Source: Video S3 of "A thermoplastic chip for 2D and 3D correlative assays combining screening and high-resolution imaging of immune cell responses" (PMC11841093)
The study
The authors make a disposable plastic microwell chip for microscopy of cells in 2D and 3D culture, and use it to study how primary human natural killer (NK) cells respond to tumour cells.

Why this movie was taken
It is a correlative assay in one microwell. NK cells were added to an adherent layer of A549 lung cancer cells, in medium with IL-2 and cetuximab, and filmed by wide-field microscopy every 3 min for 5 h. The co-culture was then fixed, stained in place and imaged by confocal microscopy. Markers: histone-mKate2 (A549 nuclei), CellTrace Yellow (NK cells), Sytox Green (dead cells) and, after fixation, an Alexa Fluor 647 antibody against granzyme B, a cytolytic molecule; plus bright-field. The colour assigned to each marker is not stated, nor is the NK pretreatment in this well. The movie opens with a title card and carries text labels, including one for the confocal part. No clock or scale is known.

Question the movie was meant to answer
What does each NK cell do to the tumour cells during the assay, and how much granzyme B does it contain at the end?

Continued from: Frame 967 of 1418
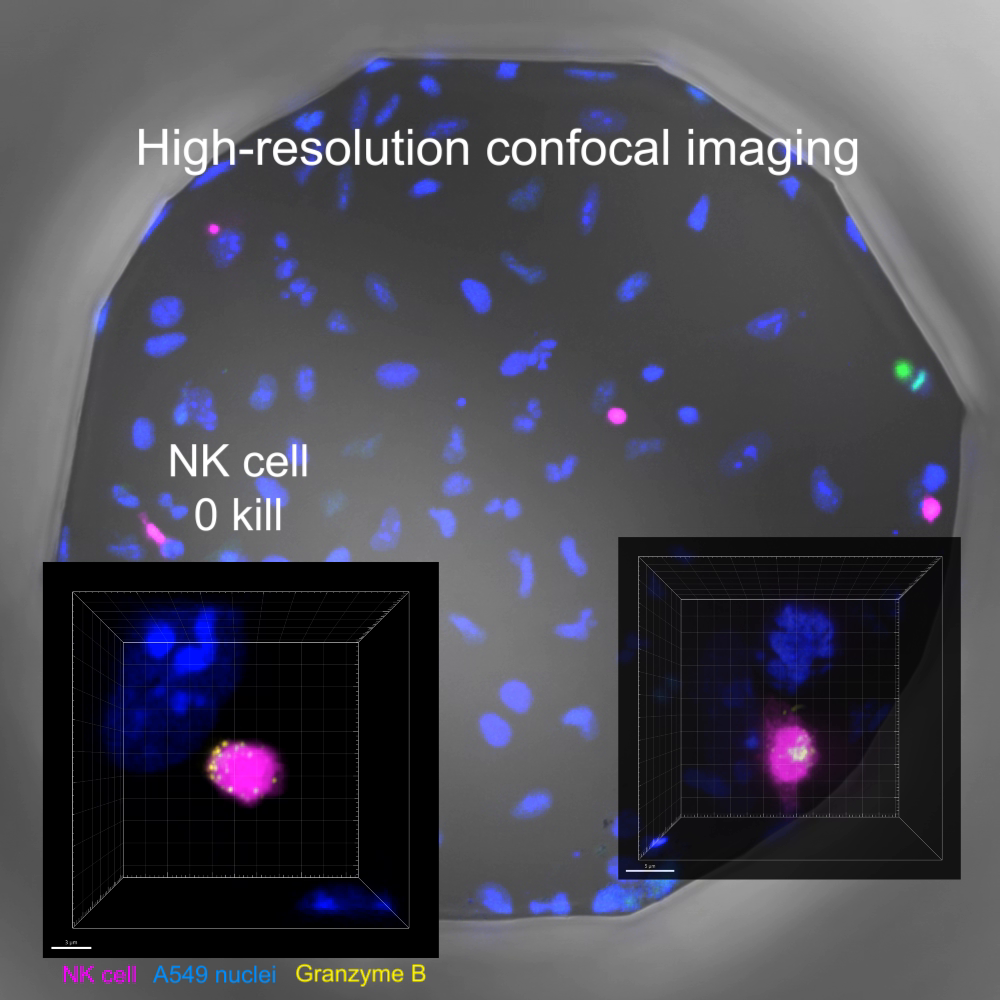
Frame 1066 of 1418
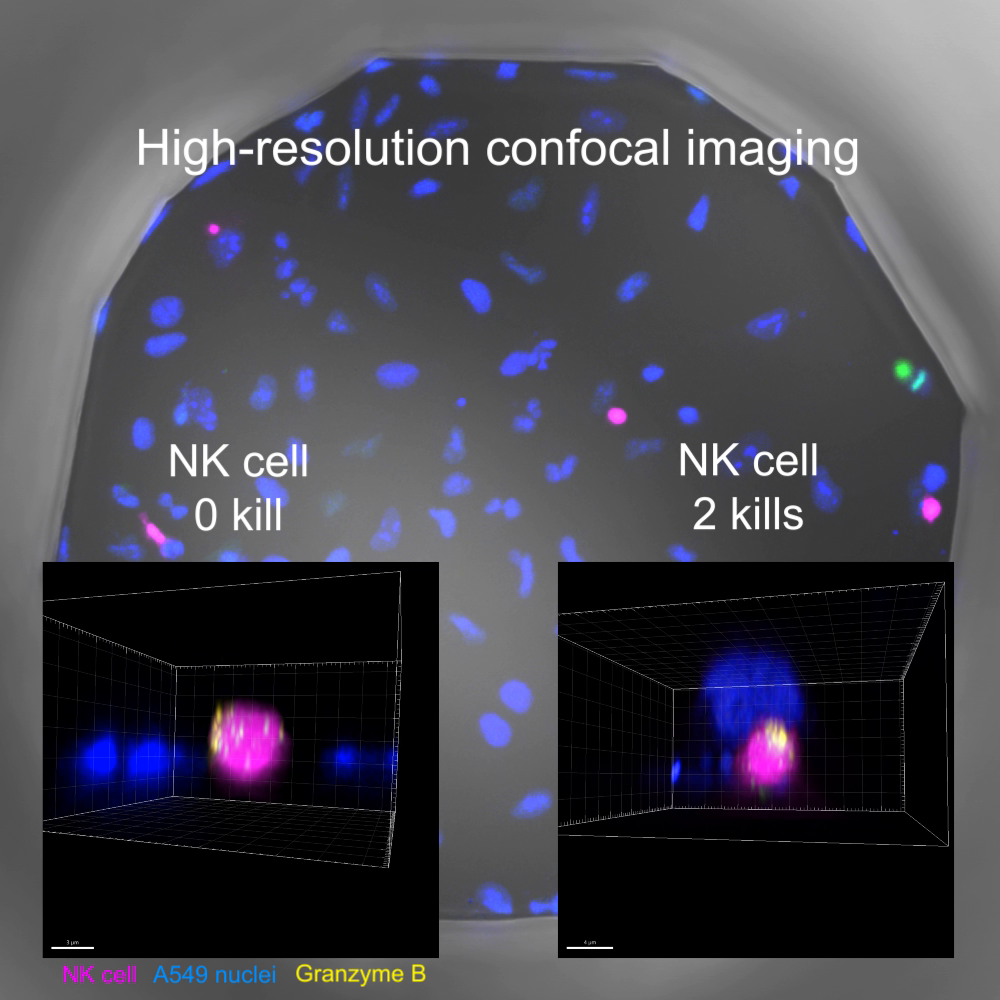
The fixed NK cells have not changed, but side views show how each had arranged its granules. In the killer with 2 kills, the granzyme B cluster sits near the top, away from the well floor, taking the low, flat A549 nuclei as marking the floor. That supports convergence, probably at the microtubule-organising centre, without docking at a basal synapse. The lumpy nucleus beyond it, in the killer's second victim, rises higher than the NK cell, so that body is still rounded, as expected of a dying cell that never spread again.

The faint granzyme B that seemed to lie between the two now appears at the killer's base. Granules in a thin basal protrusion, or material left on the floor, fit better than transfer into the nuclear region.

The 0-kill cell keeps its granules along the lateral margin toward its A549 neighbour, with a few opposite. Partial polarisation remains possible, making late failure of docking or release as plausible as weak activation. Granzyme B amounts remain uncompared, because display settings are unknown.

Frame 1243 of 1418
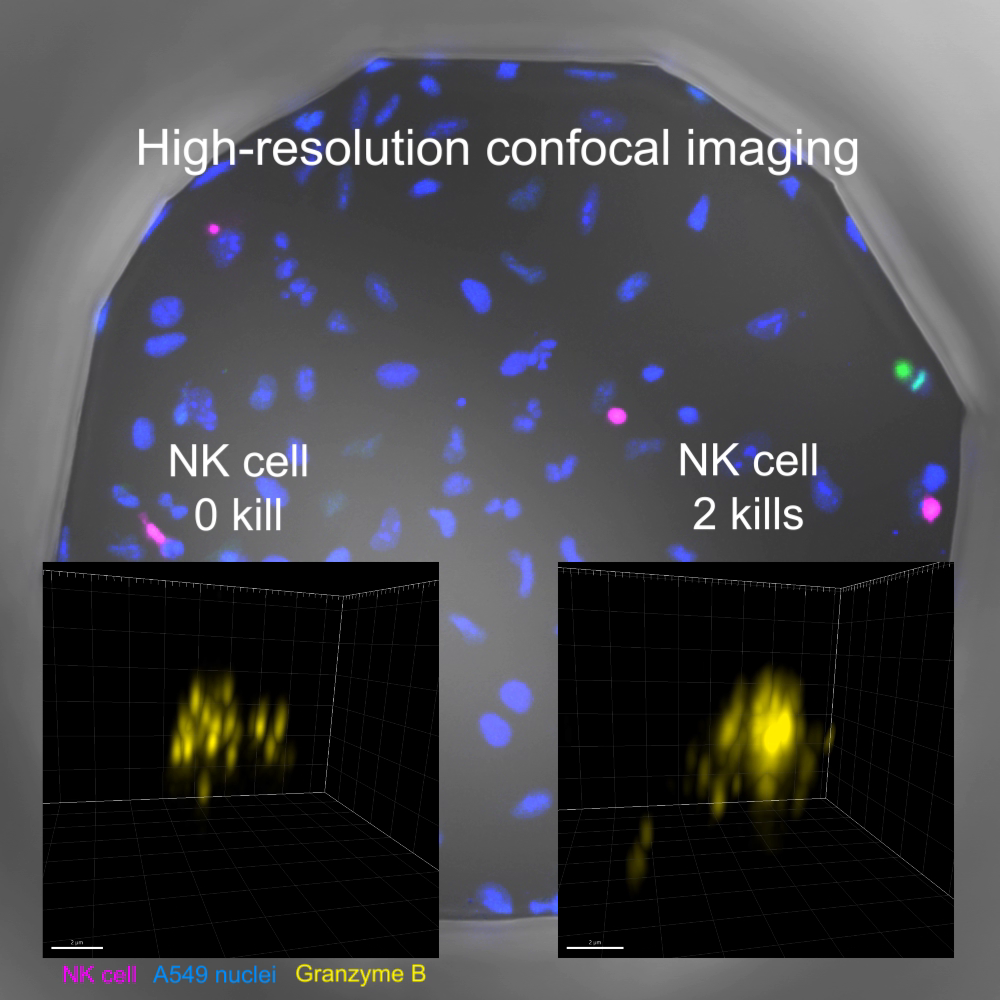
The killer with 2 kills had granzyme B in at least two pools when fixed: a dense core about 2 µm across, and separate granules spread around and below it. My "one compact cluster" was therefore too simple; convergence was incomplete, or some granules had dispersed again after an attack. The 0-kill cell has no such core. Its granules stay separate, in a larger and a smaller group with a gap between, probably where they fit around the nucleus. Their vertical streaking is mostly axial blur.

The authors' model marks roughly thirty granules in each cell, in the killer crowded into its upper half, though merged ones in its core could be undercounted. The scale bars now nearly match, and the killer's displayed granzyme B is about one and a half times that of the 0-kill cell. That argues further against depletion, but display settings and starting stores remain unknown.

Two faint granules lie several micrometres from the core, apparently beyond the main cell body. A thin basal process or shed material both remain possible, and neither proves delivery to a target.

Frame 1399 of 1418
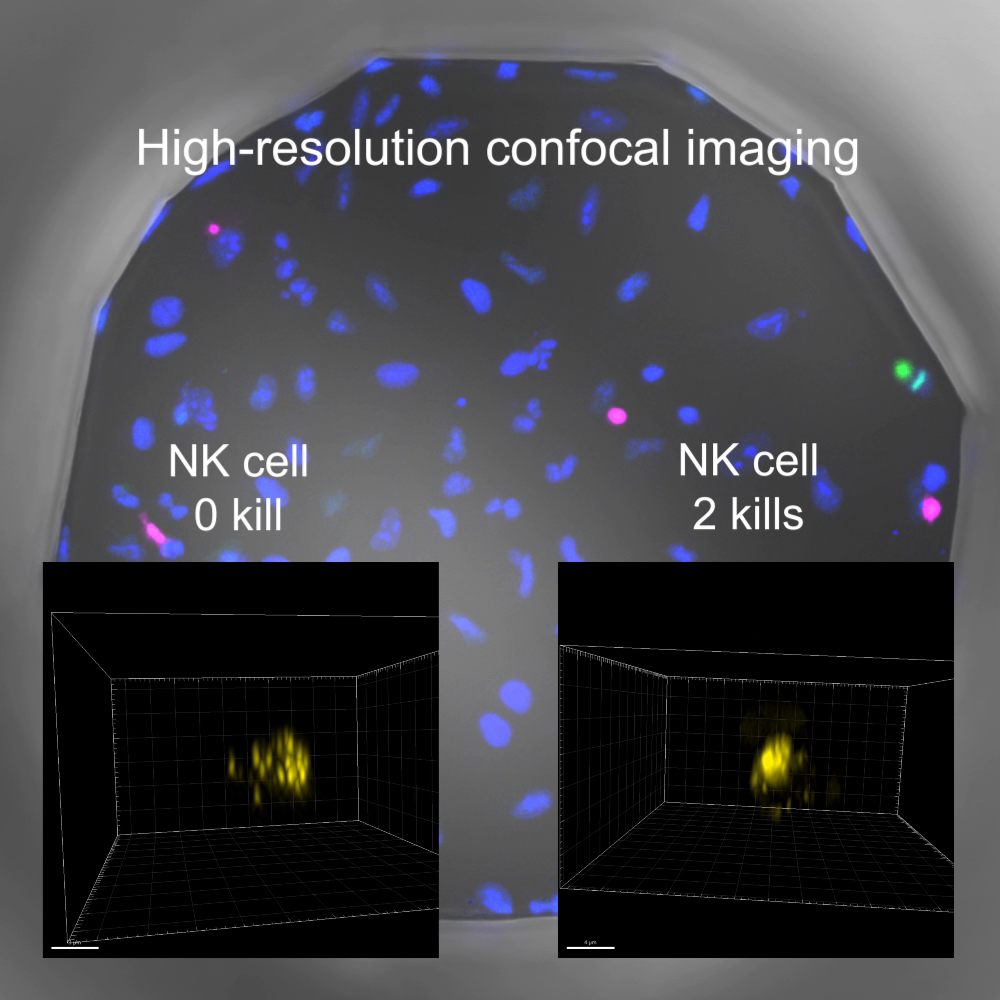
The two fixed NK cells hold the same cytolytic molecule in different arrangements, and seeing them from many sides shows the difference is not an accident of viewing angle. The killer with 2 kills keeps its dense core of about 2 µm in every view, so many of its granules really are gathered in one place, probably around the microtubule-organising centre. The 0-kill cell shows no such core from any side. Its granules lie in a loose, curved group with a few outliers, as expected if activating signals never sustained convergence, although it may have converged and dispersed earlier. The difference could reflect the last contact as much as the killing record: the killer was fixed on its dying victim, the 0-kill cell between two healthy-looking daughters.

A faint, diffuse granzyme B patch several micrometres wide appears apart from the killer's core, where the second victim's body lies. Delivered enzyme is possible, but antibody sticking to a dying cell or mKate2 bleed-through is as likely.

The comparison therefore points to granule handling rather than depletion. It rests on one cell of each kind, and the 3-kill cell's granzyme B has not been shown.

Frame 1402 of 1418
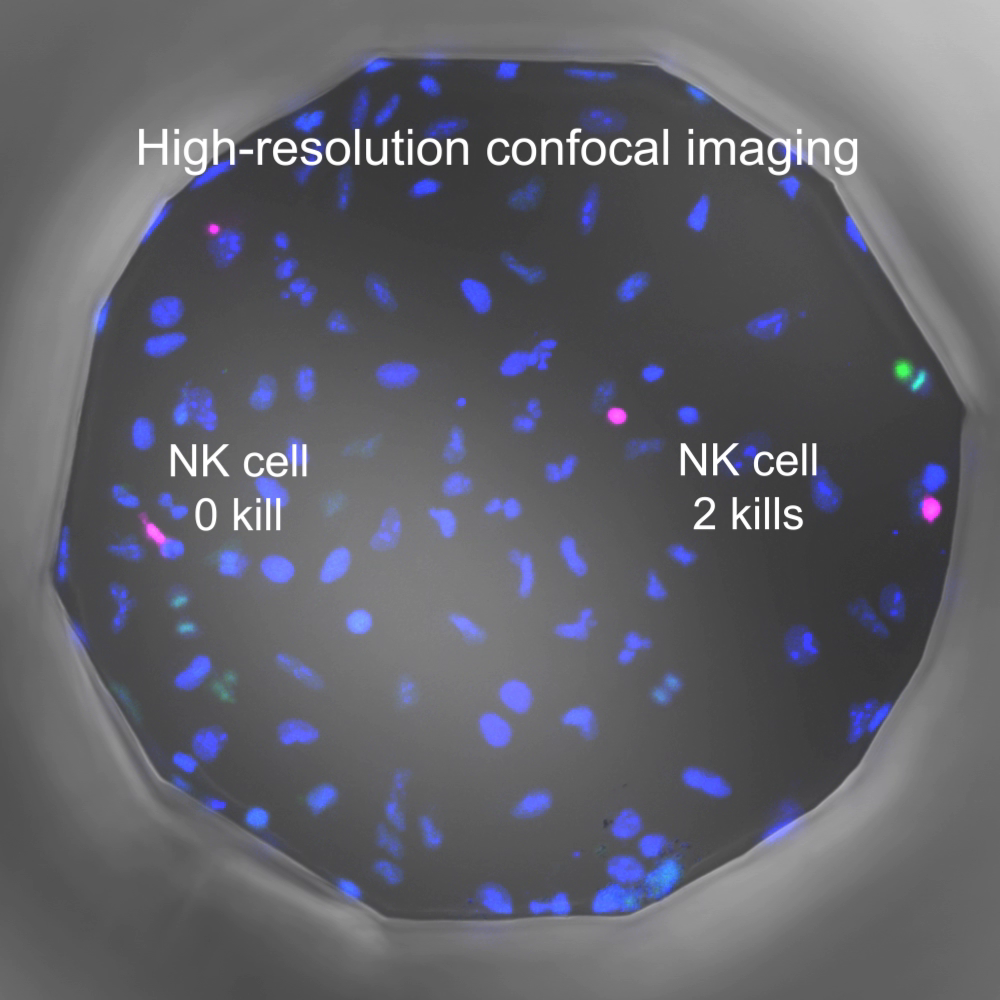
The fixed co-culture has not changed; the full view returns once the granule close-ups are removed, and it puts the two killers in proportion. Four NK cells remain in a still largely complete A549 layer, so a few deaths over several hours barely reduced the tumour cells, while paired chromatin masses show that some were dividing.

Lobed or fragmented-looking A549 nuclei occur throughout the layer, many far from any NK cell. Division errors or baseline abnormality probably explain many of them, so nuclear shape alone is poor evidence of a hit. A crowded A549 group at the well edge carries patchy Sytox without an NK cell beside it, but damage before and after fixation cannot be separated.

My earlier Sytox note needs refining: most interphase nuclei remain weak while the mitotic bars are bright, so permeabilization did not label all DNA equally, probably because compact chromatin concentrates the dye.

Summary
Four NK cells faced roughly a hundred A549 cells. Two did all the marked killing, in one early burst: the left-hand killer's three victims were marked by 66, 78 and 96 min, the right-hand edge killer's two by 75 and 84 min. The edge killer passed both targets within minutes. After 96 min no new victim was marked, although contacts continued. Both killers and the central NK cell touched A549 cells in mitosis, which divided. The central cell also held a newly divided A549 cell from 60 to about 140 min, which then flattened again, so contact alone was not enough.

Victims shrank into lobed or rounded bodies. One became Sytox-positive from about 219 min, over two hours after marking, and another weakly from about 355 min. Slow membrane failure suggests apoptosis followed by secondary necrosis, though the granzyme B and death-receptor routes cannot be separated. The layer stayed largely complete. Live filming ended at 369 min on the movie's clock.

After fixation, granzyme B formed discrete granules in both NK cells enlarged: loose groups in the 0-kill cell, and a dense core with scattered granules in the 2-kill cell.

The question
Partly answered. The authors' tallies and crosses (frames 313–490) give three kills to the left-hand cell, two to the right-hand cell and none to the central cell, and the movie supports these roles; the cross lasting to 246 min is the left-hand killer's third victim, not a later kill. The confocal views (frames 901–1399) show granzyme B in the central 0-kill cell and the right-hand 2-kill cell. The authors' model marks roughly thirty granules in each, and the killer's displayed signal is at least as high, so neither an empty non-killer nor a fully depleted killer fits. In other work, serial killing lowers granzyme B but was never seen to empty the cell (PMC1828617). Amounts here are uncalibrated, starting stores are unknown, and the 3-kill cell and the fourth NK cell are not enlarged. No relationship between kills and content can be drawn.

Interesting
1. The 2-kill cell gathered many granules into a core about 2 µm across; the 0-kill cell did not (frames 1066–1399). Killing may depend on sustained convergence more than on granzyme B store. But the killer was fixed against its own dying second victim and the 0-kill cell between two surviving daughters, so the last contact may explain it. Low confidence, with one cell of each kind. Test: stain the microtubule-organising centre, perforin and F-actin in many scored cells, sorted by contact at fixation.

2. Marked kills stopped after 96 min, although contacts continued and the right-hand killer still held granzyme B at fixation. CD16 shedding, which reduces perforin release on repeat contact (PMC6122987), or resistant targets could explain this. The stop is fairly certain, its cause is not. Test: image CD16 and a degranulation reporter live, block CD16 shedding, and add fresh targets.

3. NK cells repeatedly touched dividing A549 cells, and these completed mitosis: at about 120–132, 162–177 and 306–330 min for the left-hand killer, 177–192 min for the right-hand one and 204–228 min for the central cell. Mitotic cells might attract or hold NK cells yet resist them, or this may be chance in a dividing layer. Low confidence. Test: use cell-cycle reporters and compare contact times and death with randomised positions.

